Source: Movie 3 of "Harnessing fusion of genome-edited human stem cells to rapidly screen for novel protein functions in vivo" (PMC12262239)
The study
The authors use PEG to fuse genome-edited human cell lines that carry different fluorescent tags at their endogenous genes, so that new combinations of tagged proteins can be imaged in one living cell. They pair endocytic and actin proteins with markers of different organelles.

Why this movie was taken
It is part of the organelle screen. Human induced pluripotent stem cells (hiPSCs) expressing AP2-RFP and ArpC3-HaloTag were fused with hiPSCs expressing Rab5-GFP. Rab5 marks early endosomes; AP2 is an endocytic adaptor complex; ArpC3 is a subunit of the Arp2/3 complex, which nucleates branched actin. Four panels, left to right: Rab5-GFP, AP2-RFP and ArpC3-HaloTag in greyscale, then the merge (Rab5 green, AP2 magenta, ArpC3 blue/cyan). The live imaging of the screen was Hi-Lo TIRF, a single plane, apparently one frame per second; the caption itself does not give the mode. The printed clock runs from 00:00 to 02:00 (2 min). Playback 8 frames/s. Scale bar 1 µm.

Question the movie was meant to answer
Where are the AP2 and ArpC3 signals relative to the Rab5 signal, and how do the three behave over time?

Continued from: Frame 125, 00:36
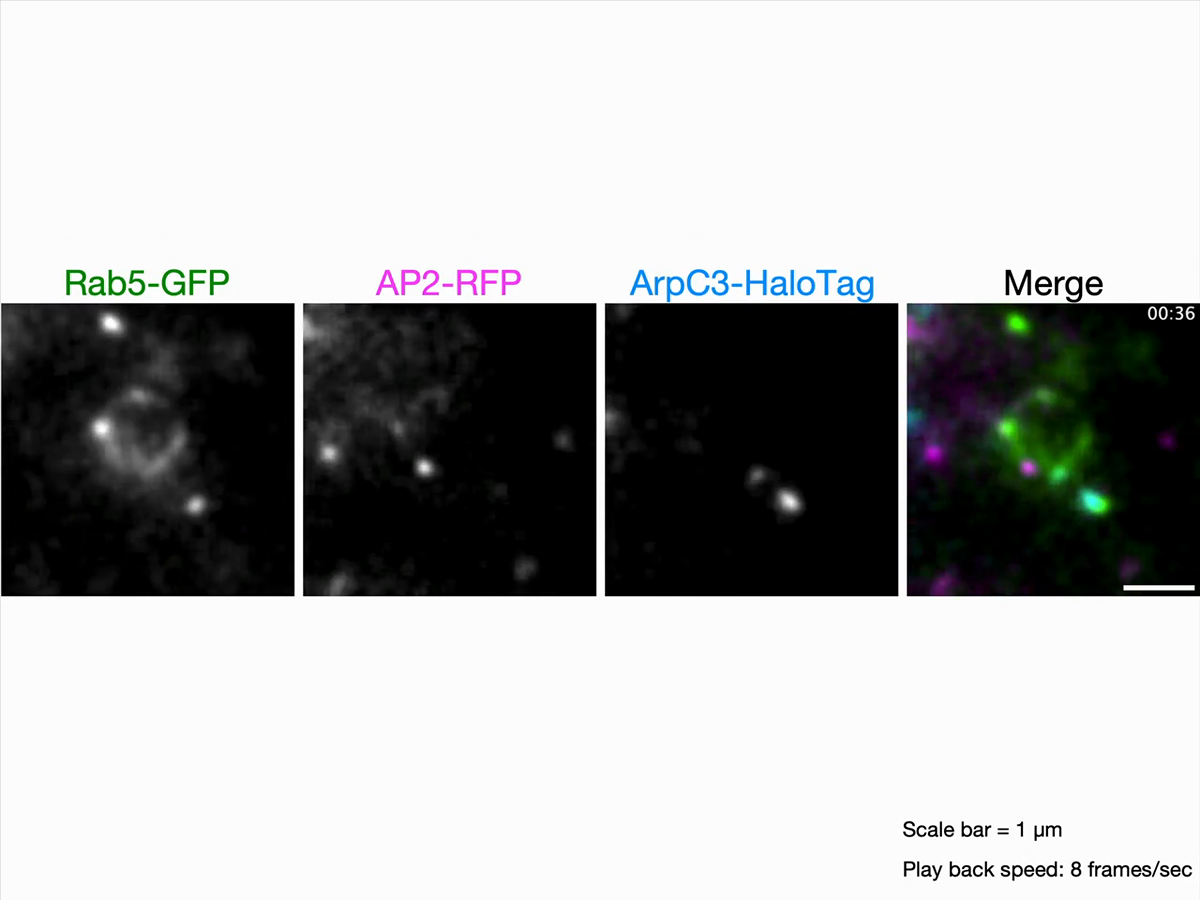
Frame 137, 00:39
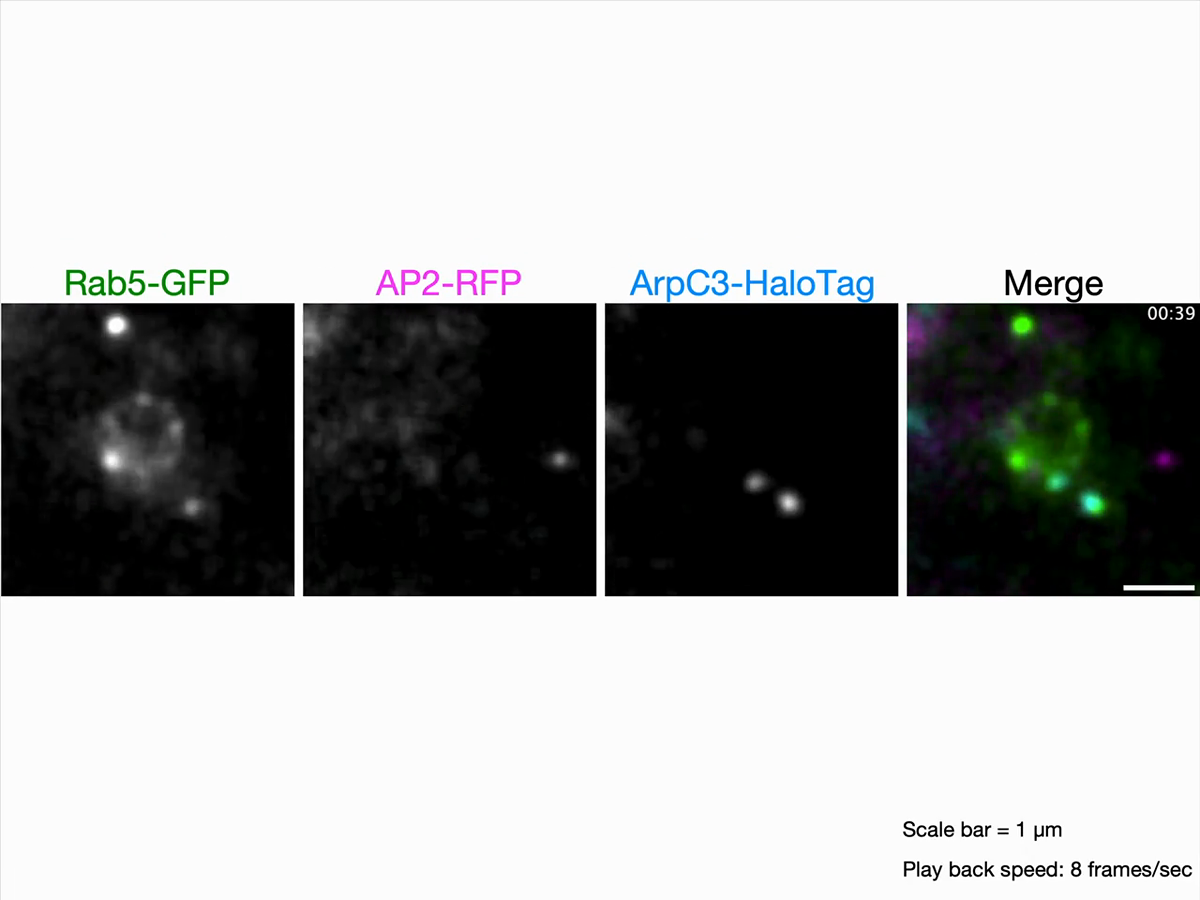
The large endosome loses its lower AP2 spot while keeping its branched actin, further evidence that the two are controlled separately. AP2 stays compact and nearly fixed through 00:38, then is gone by 00:39. The rim's ArpC3 patch, dim at 00:37, recovers and stays beside the small endosome, whose own patch also persists. The dimming I noted at 00:36 was therefore transient.

As AP2 vanishes, a concentrated Rab5 spot leaves the neighbouring flank and appears about 0.5 µm along the rim, roughly 0.2 µm from AP2's last position. A docked vesicle uncoating as Rab5 arrives would fit. However, this Rab5 may simply be a microdomain or docked endosome sliding along the rim, with AP2 lost through departure or a depth change; one time step cannot separate these.

At 00:37 Rab5 also forms a straight bar along the rim, with ArpC3 at one end, gone by 00:38. Actin might have briefly flattened or pulled this membrane, but tilting could look similar and no carrier is seen to separate.

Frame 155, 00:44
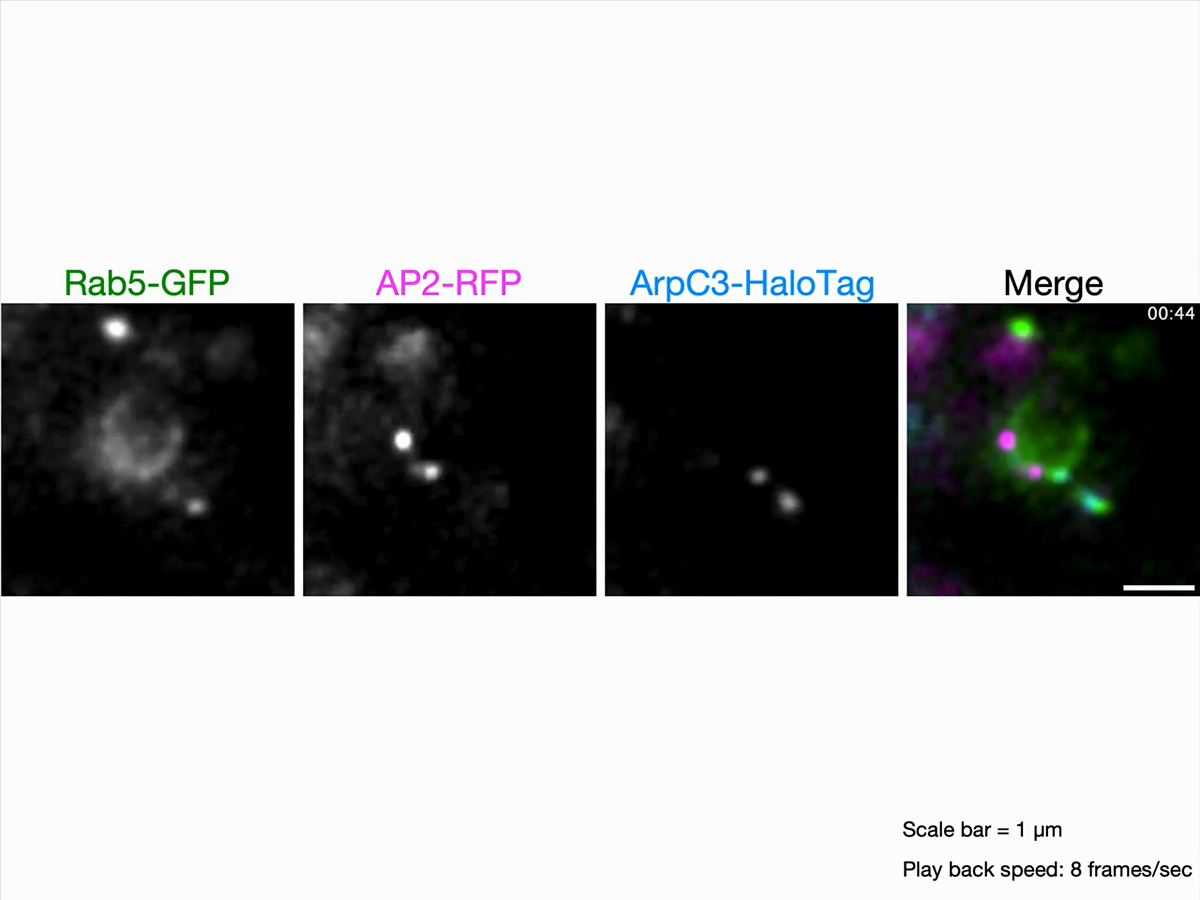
The large endosome regains AP2 at two rim sites while the concentrated Rab5 spot between them disappears, the reverse of a simple AP2-to-Rab5 handover. A faint lower AP2 spot is back at 00:40, close to where one vanished, and both spots brighten sharply by 00:43–00:44. The Rab5 spot stays put through 00:42, dims at 00:43 and is gone by 00:44. My suggestion at 00:39 of a vesicle uncoating as Rab5 arrived is therefore weakened. AP2 assembly on the membrane, newly docked vesicles, or adjacent pits could explain its return. The Rab5 ring also becomes a hazy lower arc, so a depth change may contribute to the Rab5 loss.

The upper AP2 condenses from a diffuse smear, then moves about 0.2 µm along the rim toward the lower spot at 00:44. A faint ArpC3 signal near it peaks at 00:42 and fades, possibly a brief actin burst. The main rim Arp2/3 patch stays about 0.4 µm beyond the lower AP2, so they remain neighbours, not one assembly.

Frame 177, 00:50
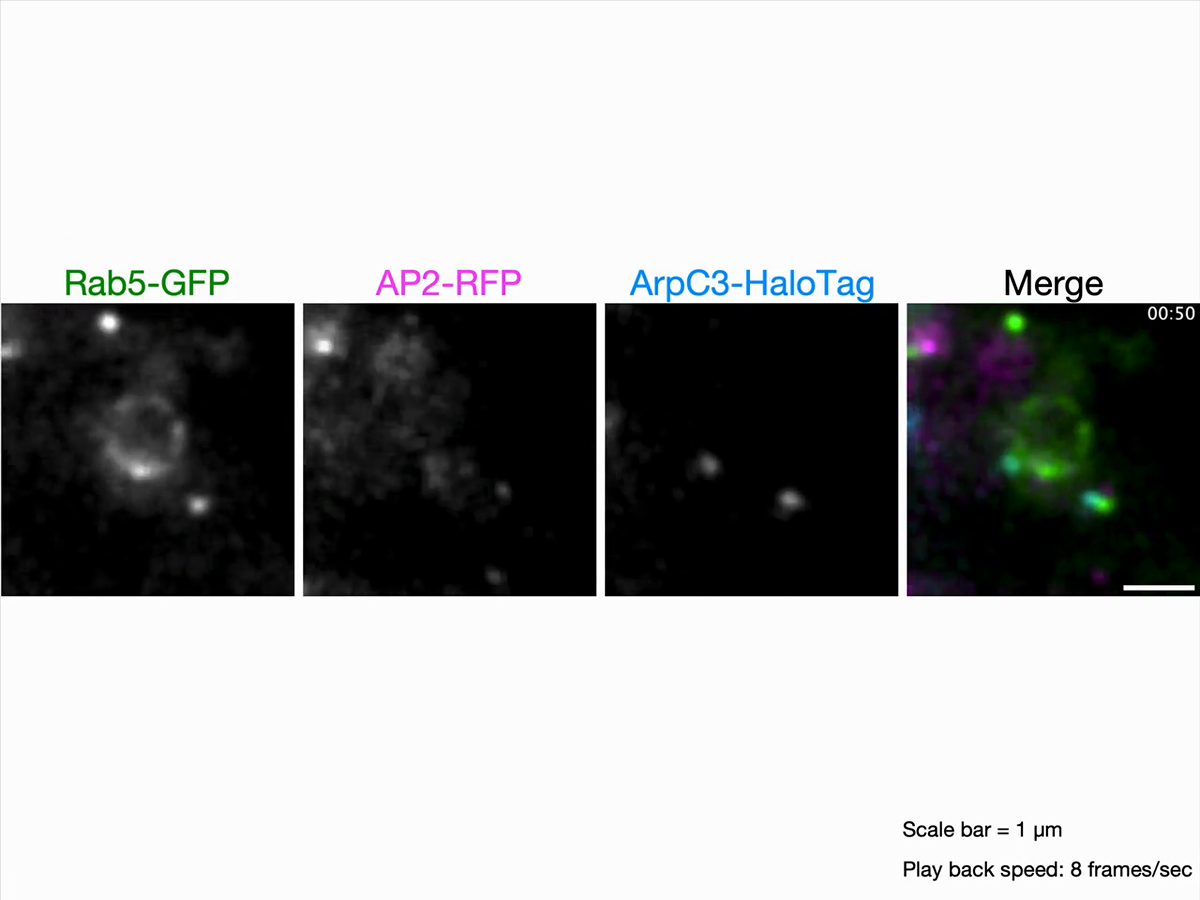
The large endosome switches where it holds branched actin, losing one rim site while building another. After 00:48 the lower Arp2/3 patch disappears within a second, while a faint ArpC3 signal about 0.7 µm around the rim, intermittently visible since 00:44, brightens to about the same level and persists to 00:50. Both sites are visible before the switch, which favours separate loss and assembly; so complete an exchange could also be a fast slide or a roll of the endosome onto that spot.

The new patch grows about 0.3 µm from where the upper AP2 spot vanished by 00:46. AP2 loss followed by stronger Arp2/3 would fit late actin assembly during clathrin-mediated internalization, as in other work, but the offset leaves independent endosomal actin equally possible.

The lower AP2 spot slides about 0.3 µm along the rim toward the old Arp2/3 site, stays bright through 00:49, then leaves only haze at 00:50, just where Rab5 is now most concentrated. Rab5 was already enriched there by 00:45, so this supports overlap, not a clean handover. The small endosome keeps its ArpC3, with faint AP2 again nearby.

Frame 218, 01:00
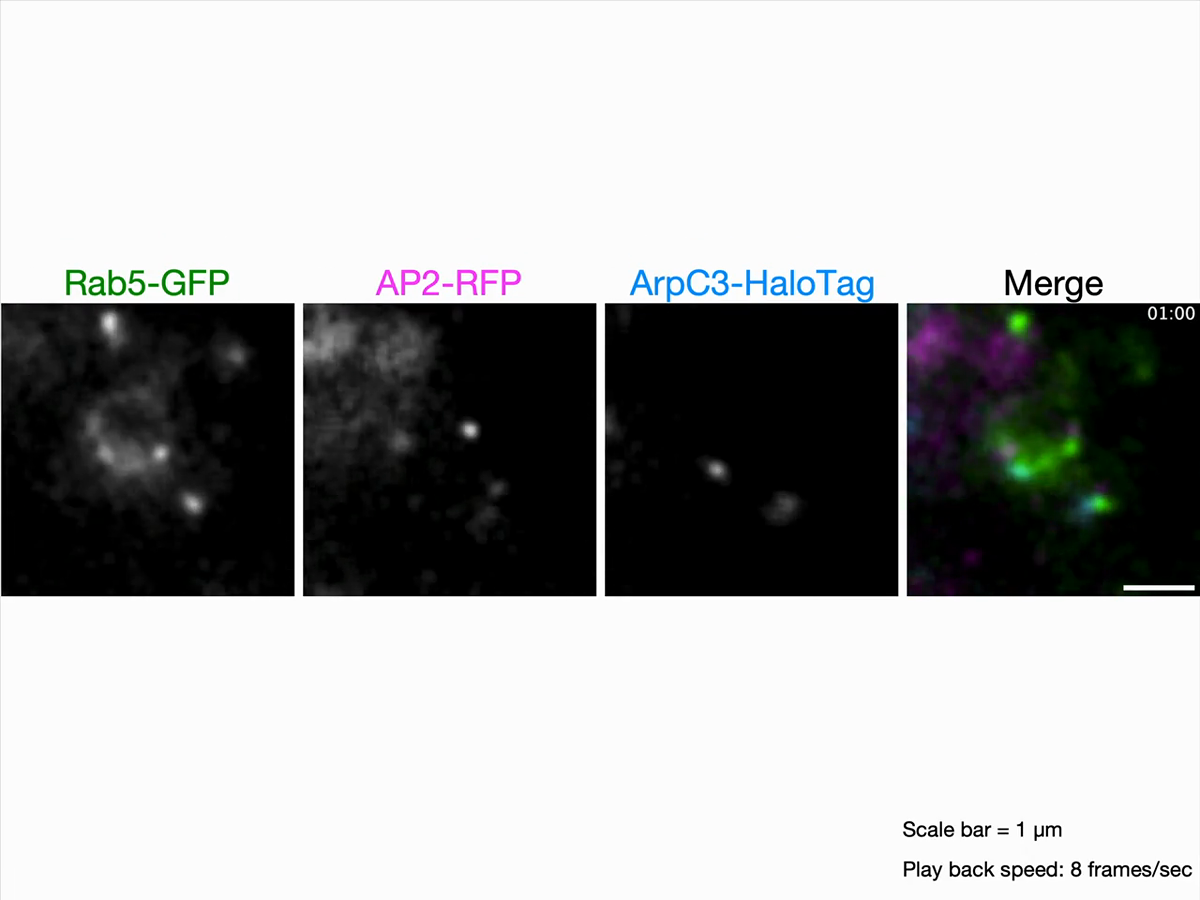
The large endosome now keeps branched actin at one site while AP2 leaves one flank and gathers on the other. The Arp2/3 patch built by 00:50 survives the whole interval: it slides about 0.35 µm along the lower rim by 00:57, then goes about half-way back and brightens by 01:00. The Rab5 ring shifts roughly 0.1 µm the same way from 00:56 while the small endosome stays put, so part of that return is the endosome carrying its actin. AP2 nearby condenses into one spot at 00:54, about 0.5 µm from ArpC3, and is gone a second later. Since this actin outlasts its nearest AP2, endosomal actin becomes likelier than the late-internalization burst I considered at 00:50.

On the far flank, an AP2 spot appears at 00:55 and climbs about 0.45 µm up the rim by 01:00, when it is faint, without detectable ArpC3. A mobile coated vesicle against the endosome fits better than a fixed pit. A compact Rab5 domain slides out of the Rab5-rich lower arc to where AP2 had just been by 00:57, then follows about 0.2 µm behind it. The two never merge: adjacency, not exchange.

The small endosome's ArpC3 becomes dimmer and broader, perhaps dispersing.

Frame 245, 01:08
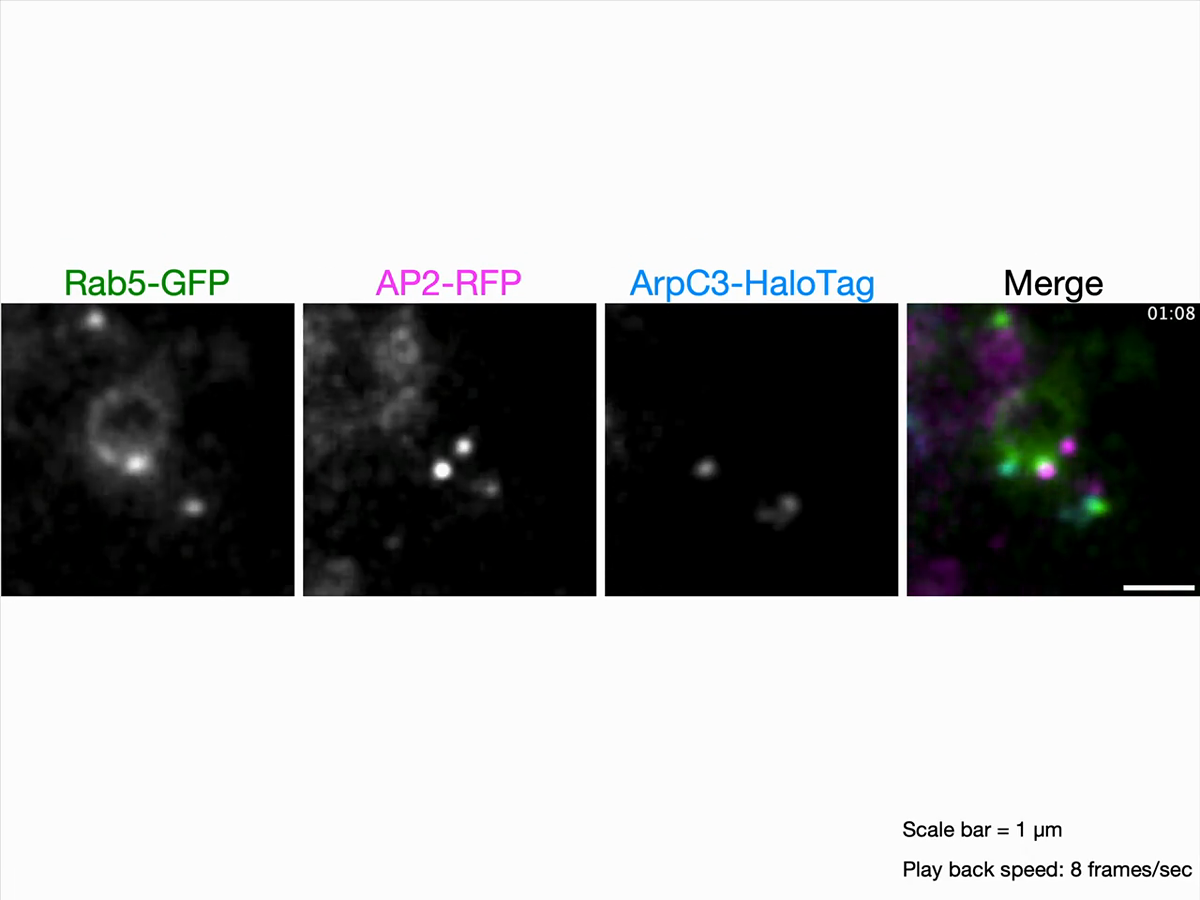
The large endosome finishes a shift of about 0.15 µm, taking its branched actin and rim AP2 with it, and AP2 then reaches a Rab5 concentration without joining the Arp2/3 patch. The small endosome does not move, so this is not field drift. AP2 on both flanks still lies on the rim after the shift, which favours vesicles docked on the endosome, or AP2 on its membrane, over pits fixed in the plasma membrane nearby.

Compact AP2 spots face each other across the Rab5 ring at 01:02–01:04. The one nearer the actin climbs its flank, fading at 01:05 and compact again at 01:06, and is gone by 01:08.

On the far flank, AP2 is a pair by 01:07. The lower member brightens and lies about 0.35 µm farther along the rim by 01:08, within about 0.1 µm of a newly compact Rab5 spot. A coated vesicle docking at a Rab5-rich domain, or acquiring Rab5 before AP2 leaves, would fit. The lower arc was already Rab5-rich, so docking needs no new recruitment; fusion is not seen.

The rim's ArpC3 patch brightens to a peak at 01:06, then dims, about 0.5 µm from this AP2, suggesting separate actin control. The small endosome's ArpC3 resolves into two connected lobes, one on its Rab5 and one about 0.4 µm away, so my suggestion of dispersal was probably wrong.

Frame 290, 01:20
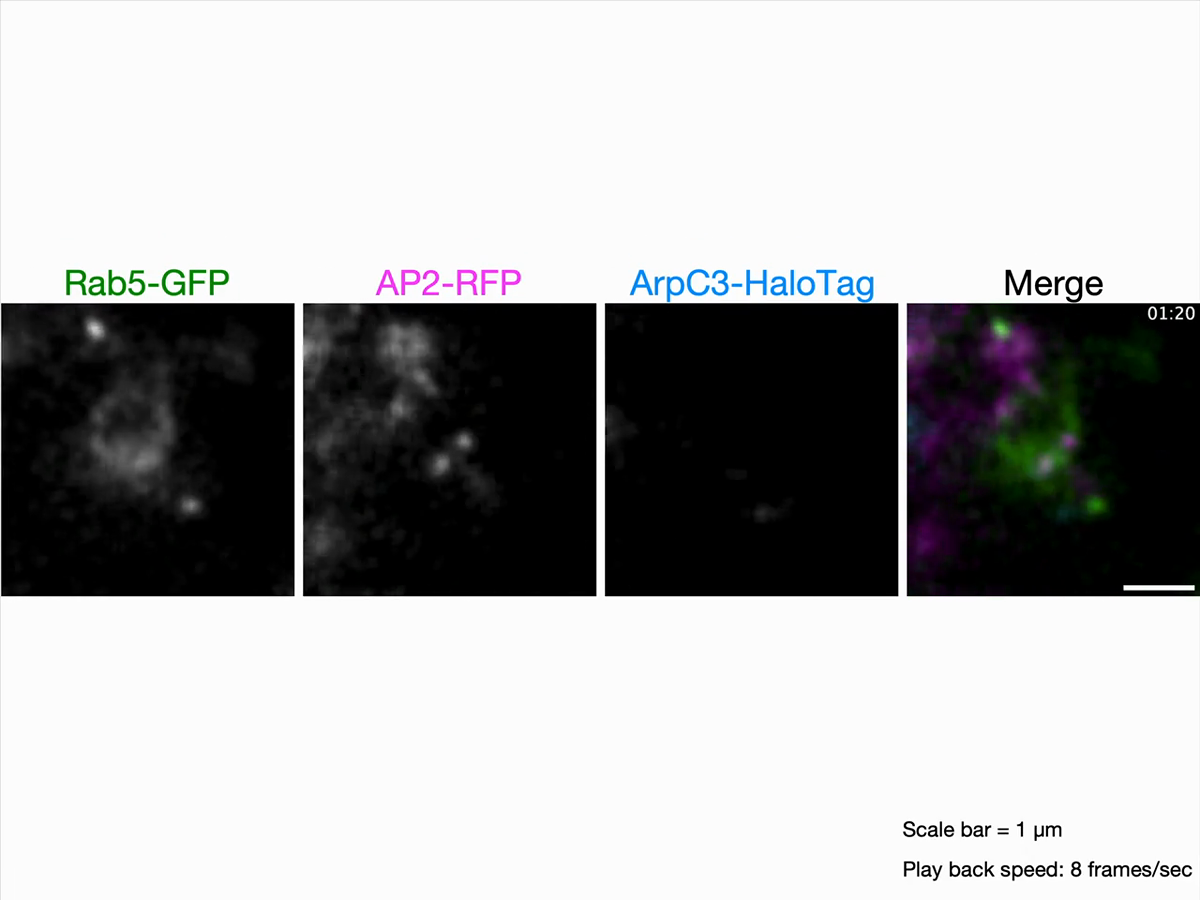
The large endosome's branched actin slides along the rim and then is lost. ArpC3 creeps about 0.4 µm along the lower rim toward AP2, closing the gap from about 0.5 to 0.2 µm by 01:19, but it dims after 01:13 and is barely detectable at 01:20. The small endosome's actin changes place as it fades: the lobe lying on its Rab5 spot falls to a trace, while the lobe about 0.4 µm away outlasts it and the Rab5 spot persists. That fits separate Arp2/3 turnover at two neighbouring sites. AP2 and Rab5 also dim at the end, so a depth change or bleaching may contribute to the overall loss.

AP2's pair becomes one compact spot by 01:10, stays single through 01:16, then is a pair again by 01:18 with nearly its old spacing of about 0.45 µm. Two structures clustering and separating would fit, as would one fading and reforming at a preferred site.

The compact Rab5 spot spreads into a lower arc by 01:10 while AP2 stays, weakening my 01:08 suggestion of a vesicle acquiring Rab5.

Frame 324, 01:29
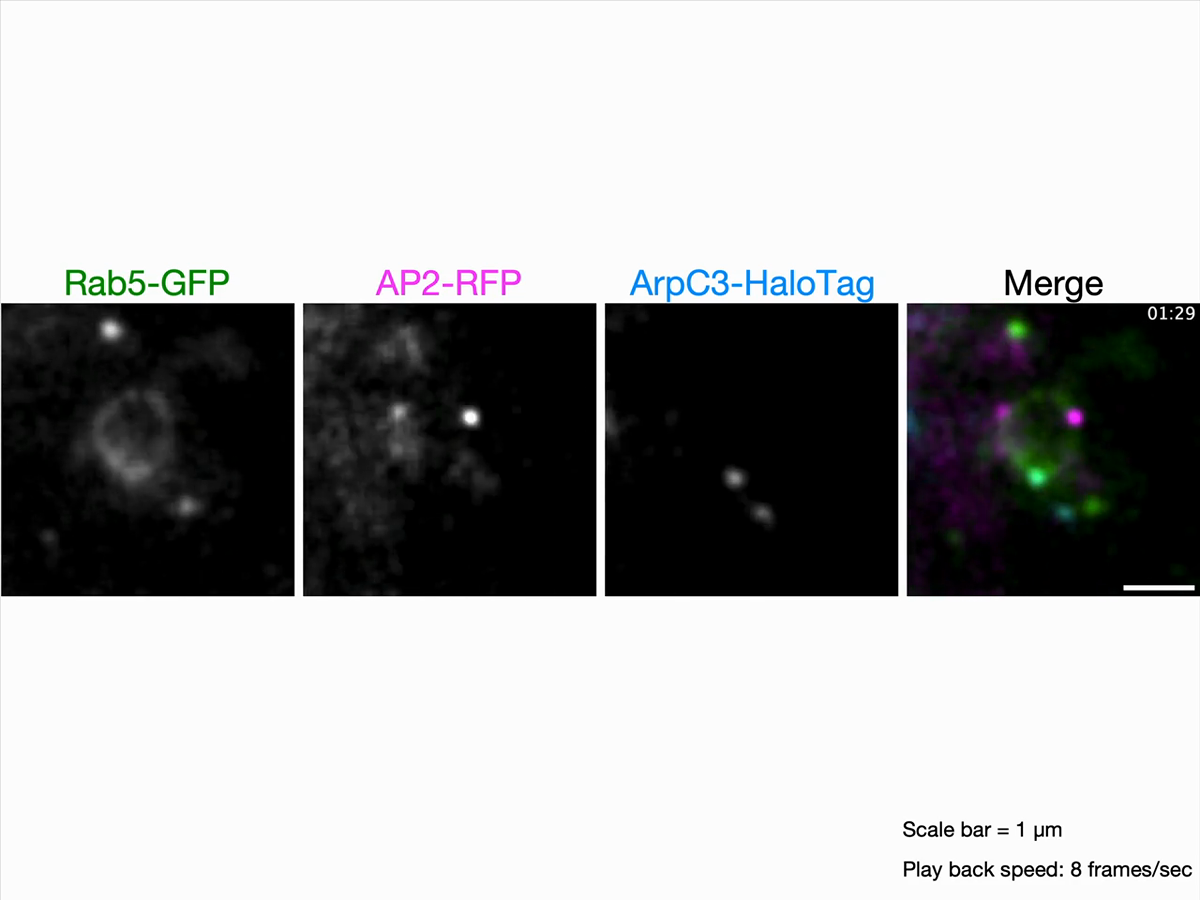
The large endosome regains branched actin on its Rab5-rich lower rim, so the loss I described at 01:20 was transient. ArpC3 returns faintly by 01:22 and clearly by 01:23, close to where it faded, and stays there, brighter, to 01:29. The second ArpC3 site also brightens, but only at the lobe about 0.4 µm from the small Rab5 endosome; none remains on that endosome. It is therefore better read as a separate actin site than as that endosome's own. Return near old positions fits preferred sites of Arp2/3 activation, but also patches re-entering the illuminated layer.

AP2's pair becomes one dominant lower spot about 0.2–0.3 µm from ArpC3 at 01:22–01:23, then weakens to a faint streak by 01:24 as ArpC3 rises. That order would suit late actin at a coated pit, but ArpC3 then persists for seconds without AP2 beside it, so endosomal actin remains likelier. A compact spot appears higher on that flank by 01:25 and brightens to 01:29, shifting about 0.2 µm up the rim, now about 1 µm from the rim's actin and without detectable ArpC3. AP2 assembly in an adjacent pit would fit, as would a coated vesicle held there. The weak Rab5 beneath it shows no handover.

